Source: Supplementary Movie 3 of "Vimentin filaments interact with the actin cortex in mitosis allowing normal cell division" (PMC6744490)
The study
The authors express full-length vimentin (an intermediate filament protein) or versions shortened at the C-terminal tail in cultured cells, and study how the filaments are arranged and how the cells go through mitosis.

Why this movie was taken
It belongs to the time-lapse comparison of full-length and tailless vimentin. The cells are SW13/cl.2 human adrenal carcinoma cells, which lack their own vimentin. They were transfected with a plasmid giving untagged tailless vimentin (residues 1-411) and, as a separate product, a red fluorescent protein, plus a tracer amount of GFP-tagged vimentin(1-411). Green reports the tailless vimentin; grey is the DIC (transmitted light) image. The red protein and DNA are not shown as separate channels. There is one panel, an overlay of DIC and green. Images were taken every 15 min; the printed clock (h:min:s) runs from 0 to 9 h 30 min. No scale bar is printed.

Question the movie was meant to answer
How do cells containing tailless vimentin behave over time if they enter mitosis, and where is the vimentin during this time?

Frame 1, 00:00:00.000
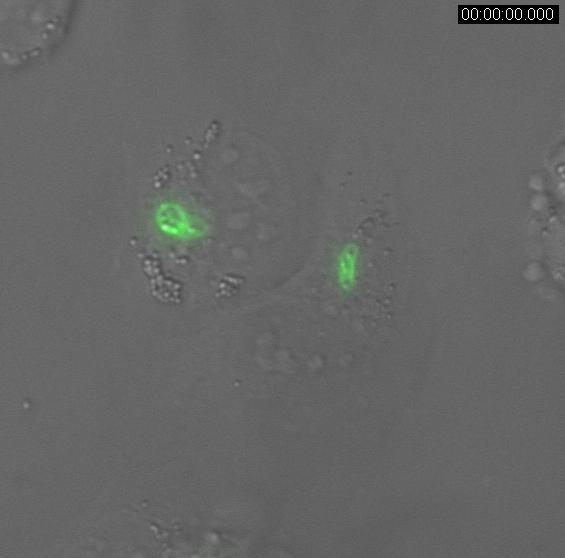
Vimentin subunits pair as coiled coils and assemble into filaments, which in most interphase cells spread from around the nucleus towards the periphery, guided by microtubules and actin. At mitosis the cell rounds up, and kinases such as Cdk1 and Aurora B phosphorylate vimentin, mainly in its head domain. In other work the network then either breaks down or persists and is rearranged, depending on cell type. The tail, missing here, has been linked to actin binding and filament organisation. Because SW13/cl.2 cells make no vimentin of their own, the tailless protein must build any structure alone, so the experiment can ask where it goes, and how the cell copes, if division begins.

Two neighbouring expressing cells are in interphase: both are flat and spread, with pale, nucleolus-like bodies in their nuclear regions and no rounding. Each has gathered its tailless vimentin into one compact, juxtanuclear body rather than an extended network. Strands and loops within it suggest bundled or coiled filaments rather than a formless aggregate, although single filaments cannot be resolved. Refractile granules, probably lipid droplets or vesicles, cluster nearby, so the vimentin may sit in the organelle-rich centrosomal region, but no centrosome marker confirms this.

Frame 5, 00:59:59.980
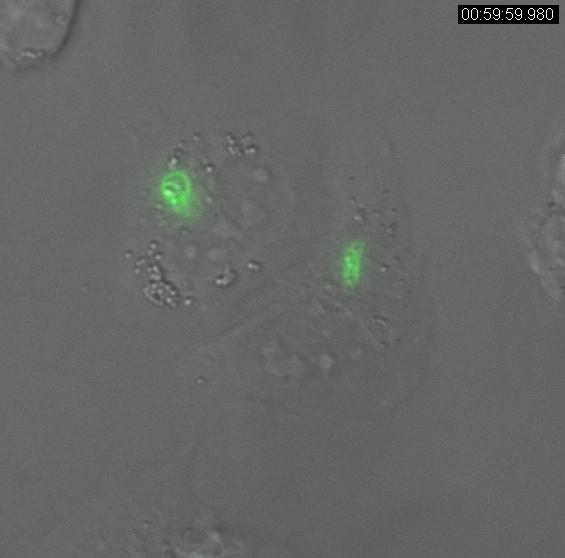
Both expressing cells remain in interphase: they are still spread, and their nucleoli persist with no sign of rounding or chromosome condensation. Their tailless vimentin stays compact and juxtanuclear, neither extending a network nor dispersing, so the body is a stable structure over an hour.

In the cell with the looped body, the nucleus appears to rotate, mostly in the last 15 minutes. Nucleoli at its opposite ends shift in opposite directions, and the vimentin body moves around the nuclear edge in the same sense, its tapered end turning with it. This suggests that the body is mechanically linked to the nucleus or to a shared perinuclear cytoskeleton. In other cultured cells, dynein pulling along microtubules can rotate nuclei, which is a plausible cause here. Its granules disperse and regroup around the nucleus, probably through microtubule motors, while the vimentin keeps its form. The neighbour's body tilts only slightly and tilts back.

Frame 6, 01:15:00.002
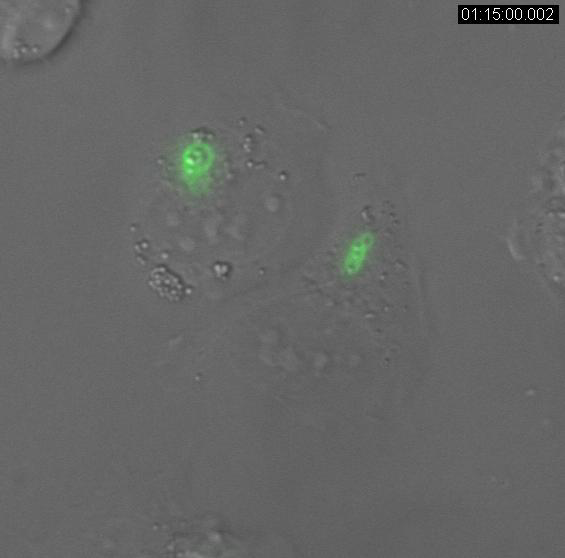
The looped-body cell is still in interphase and its nucleus is still turning. Its nucleoli keep their relative arrangement while the line joining the outermost pair swings roughly 40° clockwise. The tailless vimentin moves around the nuclear edge through a similar angle, its tapered end still facing the nucleus. This matching movement strengthens the case for mechanical coupling, either directly to the nuclear envelope or through a shared perinuclear cytoskeleton. The large granule cluster on the opposite side of the nucleus tightens but stays put, so the whole cell is not rotating. Granules capping the vimentin body appear to travel with it, perhaps because they share the same perinuclear region.

The neighbour's rod-like body tilts modestly and shows a clearer loop at one end, while its nucleoli barely move. Local cytoskeletal pulling is therefore likelier than nuclear rotation there. Both bodies stay compact, so their filaments probably hold together under these forces. Persistent nucleoli and spread shapes give no sign of mitotic entry.

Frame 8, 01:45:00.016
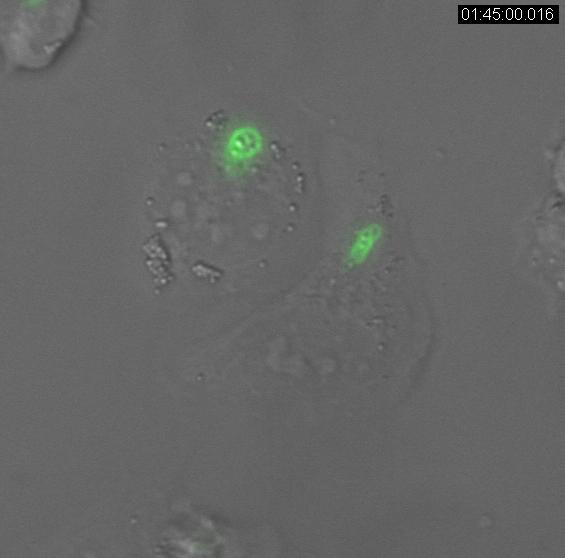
The looped-body cell is still in interphase, and its nuclear rotation is slowing. The outer nucleoli swing about 35° clockwise in the first 15 minutes but only about 10° in the next, and the tailless vimentin body follows, fast then slow, with its tapered end still facing the nucleus. This shared change of pace supports mechanical coupling.

The refractile granules also shift clockwise around the nucleus by differing amounts, so perinuclear cytoplasm is probably moving too, possibly under dynein-driven microtubule forces. Even the large cluster described earlier as staying put creeps along. The granules that capped the body now trail behind it, which weakens the earlier idea that they travel together. The vimentin keeps its outer ring and inner strands, as expected of bundled filaments that resist shear.

The neighbour's rod tilts and moves slightly away from its nucleus, while the cell margin becomes more distinct. Nucleoli persist and neither cell has rounded, so there is no evidence of mitotic entry.

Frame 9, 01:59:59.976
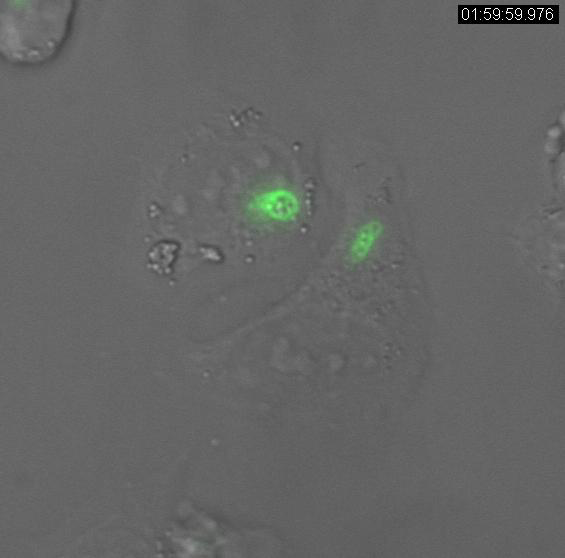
The looped-body cell's tailless vimentin resumes its clockwise travel in interphase, so the slowing in my last note was a lull for the vimentin at least. The body moves roughly 60–70° around the nuclear region in 15 minutes, and its tapered end swings by about the same angle to keep facing the nucleus. Whether the nucleus turns equally far is now unclear: several nucleoli are visible in a new arrangement, but they cannot be matched to the previous ones with confidence.

The big granule clusters shift only modestly, and one packs into a rounder clump. The vimentin therefore slips past much of the cytoplasm, either still turning as a unit with the nucleus, as the earlier steps suggest, or beginning to slide around it. Uneven dynein pulling on microtubules could produce such a burst, but neither is labelled. The body keeps its ring and inner strands, so its filaments evidently hold together.

The neighbour's rod and nucleoli barely change. Both cells remain spread with visible nucleoli, giving no evidence of mitotic entry.

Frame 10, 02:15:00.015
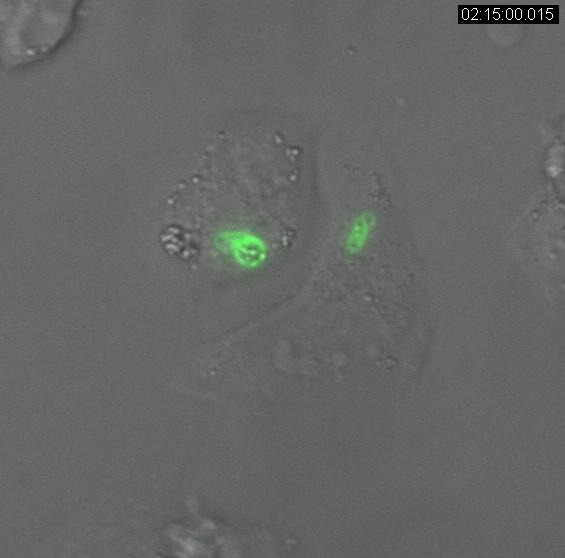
The looped-body cell is probably entering mitosis. Its nucleoli, clear 15 minutes ago, can no longer be made out, and mottled granular material fills the former nuclear region. The neighbour's nucleoli remain visible, so a general focus shift is unlikely. Nucleolar disassembly normally accompanies chromosome condensation in late prophase, driven by Cdk1, but without a DNA signal I cannot confirm condensation or envelope breakdown. Granules now lie in an arc around this region, and the cell may be starting to draw in, though it is not yet round.

The tailless vimentin stays compact, with its ring and inner strands intact, so any mitotic phosphorylation has not visibly dissolved it. The body moves far around the nuclear region, but its tapered end turns only about 30° and no longer points squarely inward. Its link to the nucleus may be loosening, perhaps as the envelope and microtubules reorganise.

The neighbour remains in interphase, its rod shifting only slightly.

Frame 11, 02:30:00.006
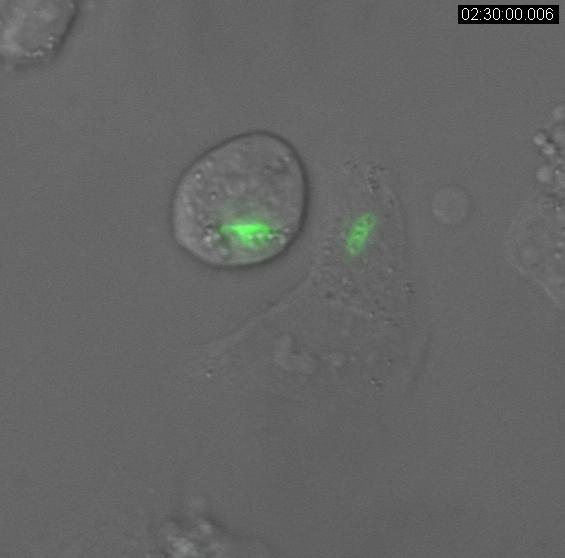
The looped-body cell has rounded up, making mitotic entry much more likely. Within 15 minutes its flat, spread form became a compact cell with a sharp, smooth margin. Rounding after nucleolar loss fits mitosis, and the absence of blebbing argues against apoptosis. In other cells, rounding comes from released adhesions, a contractile RhoA-driven actomyosin cortex and osmotic pressure. No metaphase plate can be made out, so the exact stage is uncertain.

The tailless vimentin stays in one off-centre body rather than dispersing or forming a cage under the cortex. It is now a wedge, with a straight edge towards the cell interior, and its ring is no longer distinct. The body may be pressed against the forming spindle or chromosomes, or simply tipped on its side as the cell thickens. The faint haze around it could be out-of-focus light, so it is weak evidence of disassembly. Granules crowd in at both ends, probably carried inward by the shrinking outline.

The neighbour remains in interphase, with its nucleoli and rod unchanged.

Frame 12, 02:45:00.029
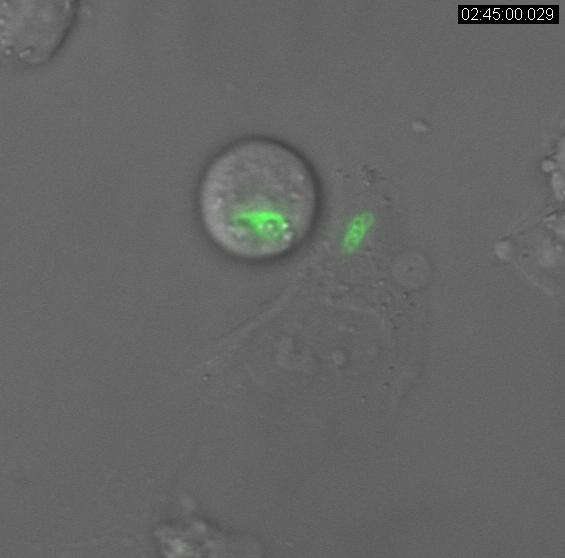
The looped-body cell completes its rounding, drawing its flattened, slightly angular outline into a near-sphere whose projected area is roughly a fifth smaller. The margin stays smooth and unblebbed, as expected if cortical actomyosin tension and osmotic pressure are now balanced evenly. This fits prometaphase or metaphase, but the thicker cell obscures its interior and no chromosome plate can be made out.

The tailless vimentin stays in one off-centre body, with its straight edge still facing the cell interior. A loop with dark gaps is visible at one end, so the ring I called indistinct was probably tipped or out of focus rather than dismantled. Granules lie in or against this loop and may be trapped by the bundled filaments. The inward haze persists without clearly spreading, so there is still no good sign of disassembly. The body might be excluded from the spindle region, but the spindle is unlabelled.

The neighbour remains in interphase, its nucleoli and rod largely unchanged.

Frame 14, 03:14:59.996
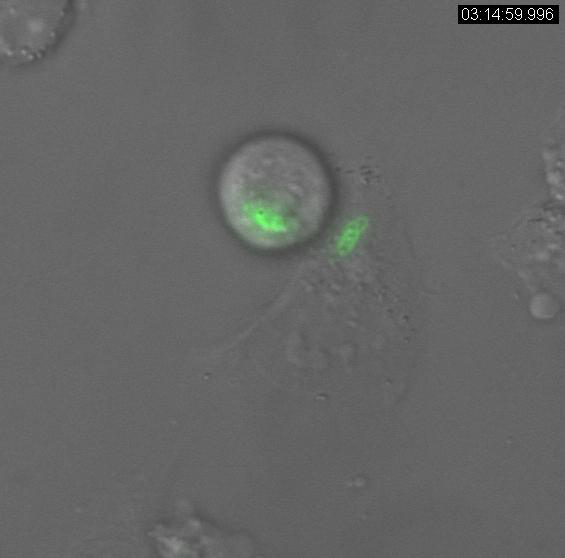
The looped-body cell holds its round, smooth-margined form, now about 45 minutes after rounding first appeared. It shows no anaphase elongation or cleavage furrow, so it is probably still in prometaphase or metaphase, too early to call delayed. Chromosomes remain unresolved.

The tailless vimentin still forms a single off-centre body. Its straight inner edge swings roughly 25–30° clockwise in the first 15 minutes, then nearly holds that angle. Spindle rotation, which dynein at the cortex drives in other cells, could carry it, but so could the whole round cell turning. In the next 15 minutes the cell shifts towards its neighbour, as weakened mitotic adhesion would allow. The vimentin body keeps its length and brightness while its loop is lost from view. The body has therefore probably tipped or moved slightly in depth within the taller cell; a stable signal gives no sign that its filaments are loosening.

The neighbour stays in interphase, its nucleoli and rod preserved.

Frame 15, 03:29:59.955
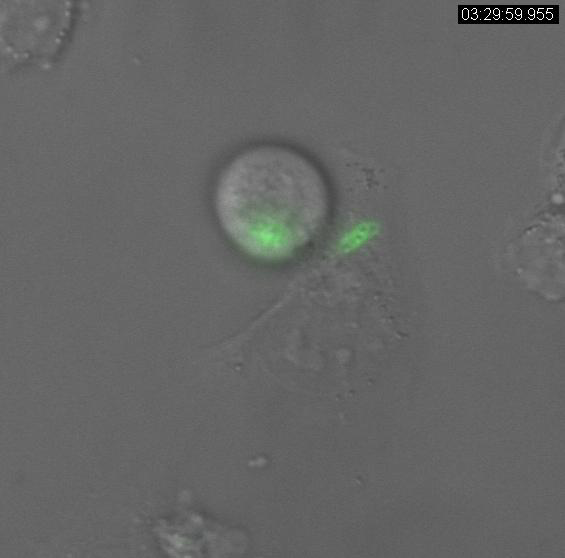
The looped-body cell is still rounded in what is probably prometaphase or metaphase, about an hour after rounding first appeared. It remains smooth and nearly circular, with no anaphase elongation or cleavage furrow. An hour is not clearly abnormal for cultured cells, so this cannot yet be called a delay. The whole cell drifts slightly, as loosened mitotic adhesion would allow.

Its tailless vimentin stays in one eccentric mass, now a little nearer the cortex, but the straight inner edge and dark gaps are lost in a diffuse glow. The cell's own granules blur too, while the neighbour's rod stays crisp, so the body has probably moved out of focus in this tall cell. Partial loosening by mitotic phosphorylation remains possible, but the signal has not spread evenly through the cytoplasm, which argues against wholesale disassembly.

The neighbour stays in interphase: its rod pivots roughly 20–25° clockwise while its nucleoli hardly move, again suggesting local cytoskeletal pulling rather than nuclear rotation.

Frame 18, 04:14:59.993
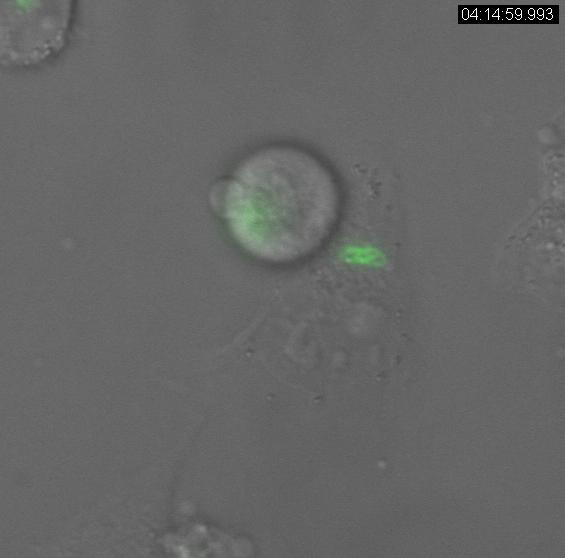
The looped-body cell remains rounded, probably still in prometaphase or metaphase, with no anaphase elongation or cleavage furrow. About 1 h 45 min after rounding appeared, mitosis already looks prolonged: in the study's companion movies, a cell with full-length vimentin and another with the same tailless protein each divide within about an hour of rounding. Chromosomes are unlabelled here.

Its tailless vimentin stays in one off-centre mass and travels roughly 60° clockwise beneath the cortex, mainly in the last 30 minutes. It briefly sharpens into a bar before blurring again. This reversibility favours tipping or focus changes over progressive disassembly. Spindle or whole-cell rotation could carry it.

By the last frame a single smooth bleb, with little or no vimentin signal, has formed beside the mass. Cytoplasmic pressure probably pushes out membrane where the actomyosin cortex is weak or detached; one bleb is not evidence of apoptosis, and its closeness to the vimentin may be coincidence.

The neighbour remains in interphase with visible nucleoli; its compact rod pivots about 40–45° clockwise, half of it in the first 15 minutes, again suggesting local cytoskeletal pulling.

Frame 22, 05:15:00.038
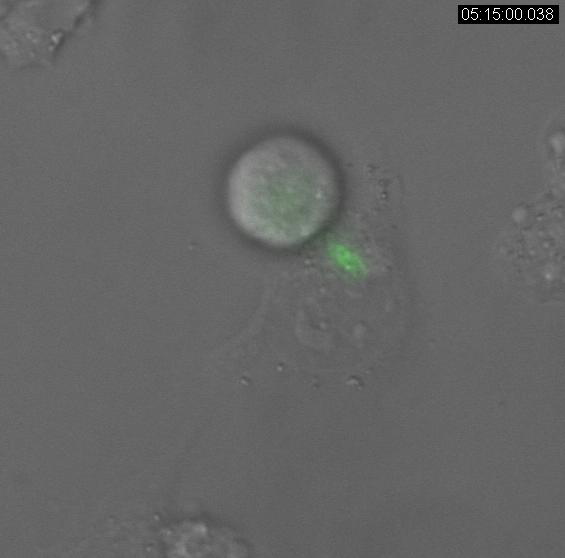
The looped-body cell is still round 2 h 45 min after rounding appeared, with no anaphase elongation or furrow. A mitotic delay now looks likely. The spindle assembly checkpoint could be holding the cell in prometaphase, but neither chromosomes nor spindle are labelled.

The bleb is gone within 15 minutes, leaving at most a small bump later. Actomyosin has probably rebuilt beneath the membrane and pulled it back, so the bleb looks reversible rather than apoptotic.

The tailless vimentin leaves its place beside the cortex, crosses the cell's middle and ends past centre, towards the neighbour, dimming into a broad haze. Its peak signal falls by about half while the neighbour's rod loses much less, so the loss is mostly this cell's own. A compact mass carried above or below the focal plane as the cell or spindle rolls would look like this. Partial disassembly is harder to exclude now, though the peripheral cytoplasm remains largely free of signal.

The neighbour stays in interphase with visible nucleoli; its bright rod pivots another 30–35° or so clockwise.

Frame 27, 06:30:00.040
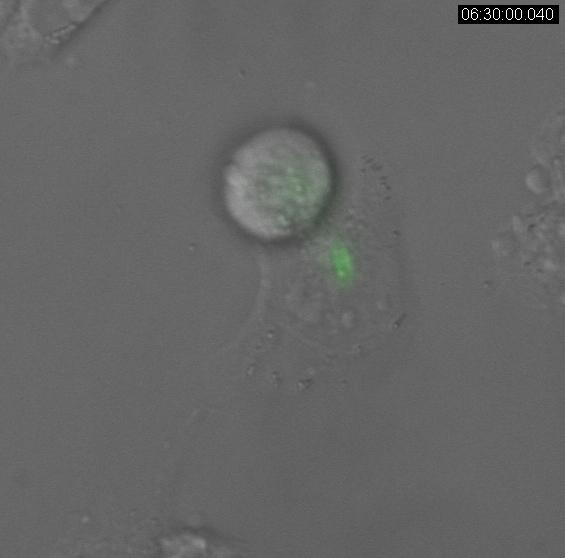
The looped-body cell remains round 4 h after rounding appeared, with no anaphase elongation or furrow, which strengthens the case for mitotic delay. Its cortex has become restless: small bumps at 05:45 grow into a bleb cluster by 06:00, a bleb sits farther around the same side at 06:15, and by 06:30 only a rough, notched margin remains. Actomyosin pressure probably bursts out at weak spots, which a rebuilt cortex then recovers. Blebs are usually rare in early mitosis and accompany high contractility or an unstable cortex [PMC7423972]. They are not specific to delay, though: a spread cell at the field edge, without visible vimentin, has also blebbed at intervals. Early apoptosis is possible, but the cell has neither shrunk clearly nor fragmented.

The tailless vimentin's dim haze moves from near the middle to the side opposite the blebs, so the earlier bleb's closeness to the vimentin was probably coincidence. The signal remains one-sided but faintly mottled, leaving defocus and partial loosening unresolved.

The neighbour stays in interphase; its compact rod pivots about 35° clockwise, mostly by 06:00, then nearly stops, and dims by about a quarter, probably through focus or bleaching.

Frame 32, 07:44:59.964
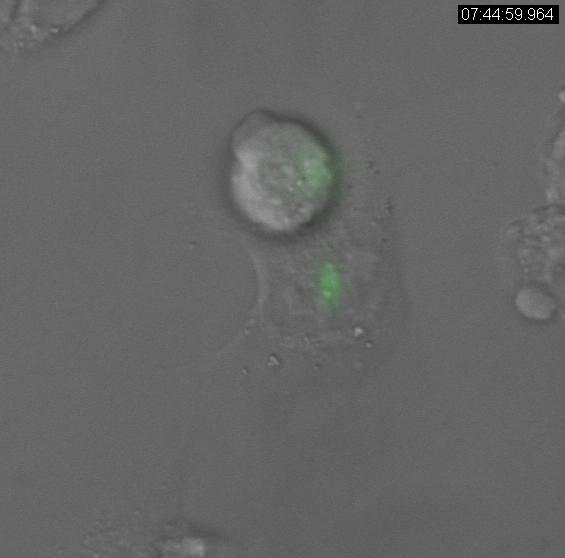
The looped-body cell is still rounded 5 h 15 min after rounding appeared, so mitotic delay remains the likeliest reading. Its cortex calms by 06:45, shows only a small bump at 07:00 and 07:15, then fails on a larger scale: one broad bulge draws the cell into a teardrop by 07:30, and at 07:45 caps it behind a one-sided notch, shifted counterclockwise. Actomyosin pressure probably drives cytoplasm through a weak cortical region. Polar bulging at mitotic exit is possible, but no paired furrow or daughter cells appear. Early apoptosis also remains possible, without fragmentation to support it.

The tailless vimentin stays one-sided, outside the bulge, and brightens near the cortex among granules. This partial recovery favours a mass returning towards focus over progressive disassembly, although it remains diffuse.

The neighbour stays flat. Its compact rod moves away from the round cell and over the nuclear region, where the nucleoli are now harder to make out; overlap or focus could explain this, so it is not yet evidence of prophase.

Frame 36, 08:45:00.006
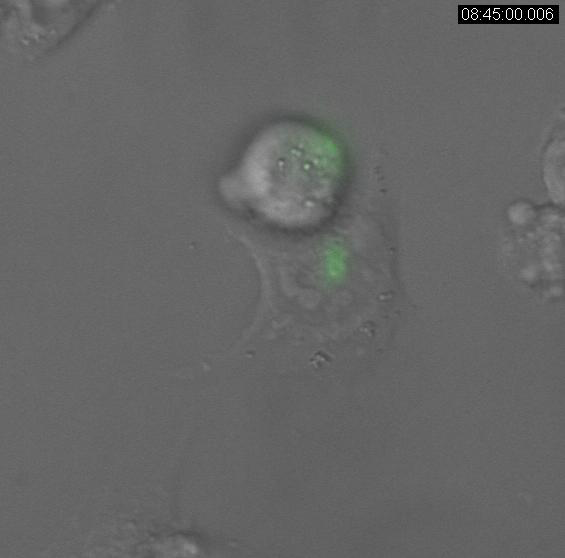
The looped-body cell remains rounded 6 h 15 min after rounding appeared, so its probable mitotic delay continues. The broad bulge is gone by 08:00, leaving a smooth outline, which argues against polar bulging leading into division. A small bleb then forms at 08:15; another sits farther counterclockwise at 08:30, and by 08:45 a larger, broad-necked protrusion projects there. Repeated recovery suggests actomyosin can still rebuild a failing cortex. Late apoptosis is unlikely without fragmentation, but slow death after arrest remains possible.

The tailless vimentin stays on the side opposite these protrusions, shifts slightly counterclockwise along the cortex and brightens modestly, as granules nearby sharpen. This again favours a mass returning towards focus, though its filaments remain unresolved. Vimentin might locally stiffen the cortex, but the first bleb formed beside it, so that is speculative.

The neighbour is still in interphase: its nucleoli are clear again, so their earlier faintness was probably overlap or focus. Its compact rod moves back towards the round cell, tilting counterclockwise and then returning.

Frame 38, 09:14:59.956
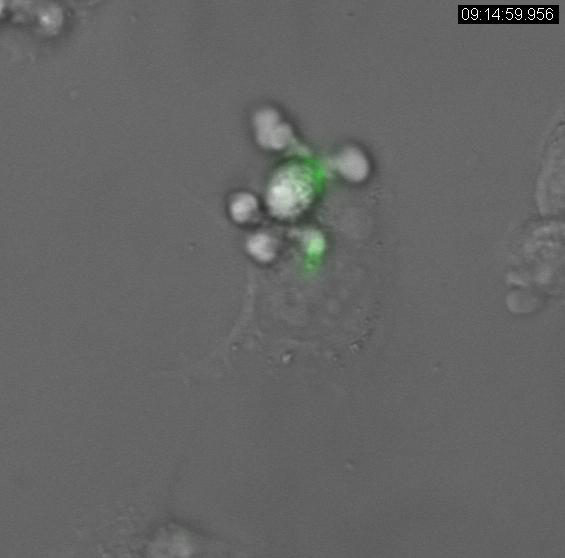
The looped-body cell dies, apparently by apoptosis, without having divided. At 09:00 it has pulled back its protrusion and is smooth and round; 15 minutes later it is a small, dense, granular core ringed by rounded fragments, some still joined by thin necks. In apoptosis, caspases cleave ROCK1, and the resulting actomyosin contraction shrinks the cell and splits it into such bodies. About 6.5 h of rounding without a furrow fits death during mitotic arrest, perhaps as Mcl-1 is degraded [PMC6120658], but caspases and chromosomes are unlabelled. The blebs I judged recoverable may have been early signs of failure.

A third cell, partly in view at the field edge and earlier showing vimentin signal, also collapses from a spread shape into dense lobes by 09:00, probably dying too. It had not visibly rounded, so general stress from imaging or expression cannot be excluded as a contributor.

The looped-body cell's tailless vimentin stays on one side of the core, brighter and reaching into adjacent necks, while most fragments carry little. Shrinkage or focus could concentrate it; caspases can cleave vimentin, but that cannot be judged here.

The neighbour remains flat. A fragment overlies its rod, so the apparent shift and brightening there may combine both cells' signals.

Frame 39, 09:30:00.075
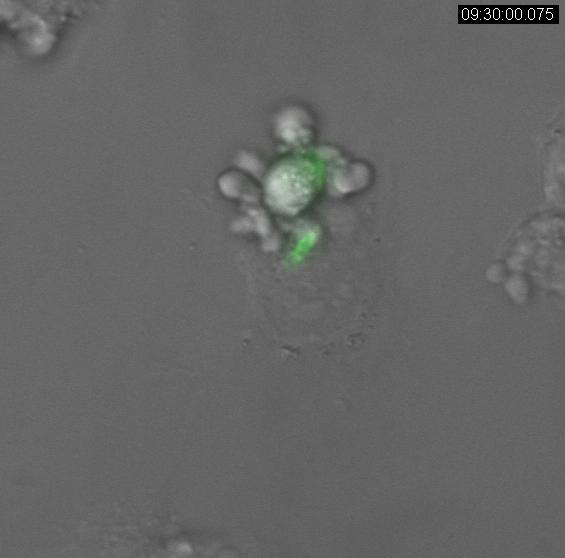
The looped-body cell continues its apoptotic break-up, and its fragments are still actively reshaping. The paired lobes on one side of the core are replaced by one rounded, granular lobe close against it. Extra lobes crowd the side where the vimentin lies, and smaller irregular pieces cluster on the opposite flank. Such rapid remodelling suggests that actomyosin still contracts and ATP remains, as in the blebbing phase of apoptosis in other cells. The core and lobes stay refractile, with no sign of swelling and lysis.

Its tailless vimentin still forms a one-sided arc along the core, reaching the bases of adjacent lobes. Apart from its passage through the cell's middle around 05:00, it therefore stayed off-centre from rounding to death, though filament integrity in the late haze is unresolved. The cell rounded for about 6.5 h without dividing, consistent with death during mitotic arrest; this single cell cannot show that tail loss caused it.

The neighbour stays flat and undivided. Its rod is distinct again, lying close to the debris and tilted about 30° clockwise of its angle at 09:00, so most of the bright signal there is probably its own vimentin.

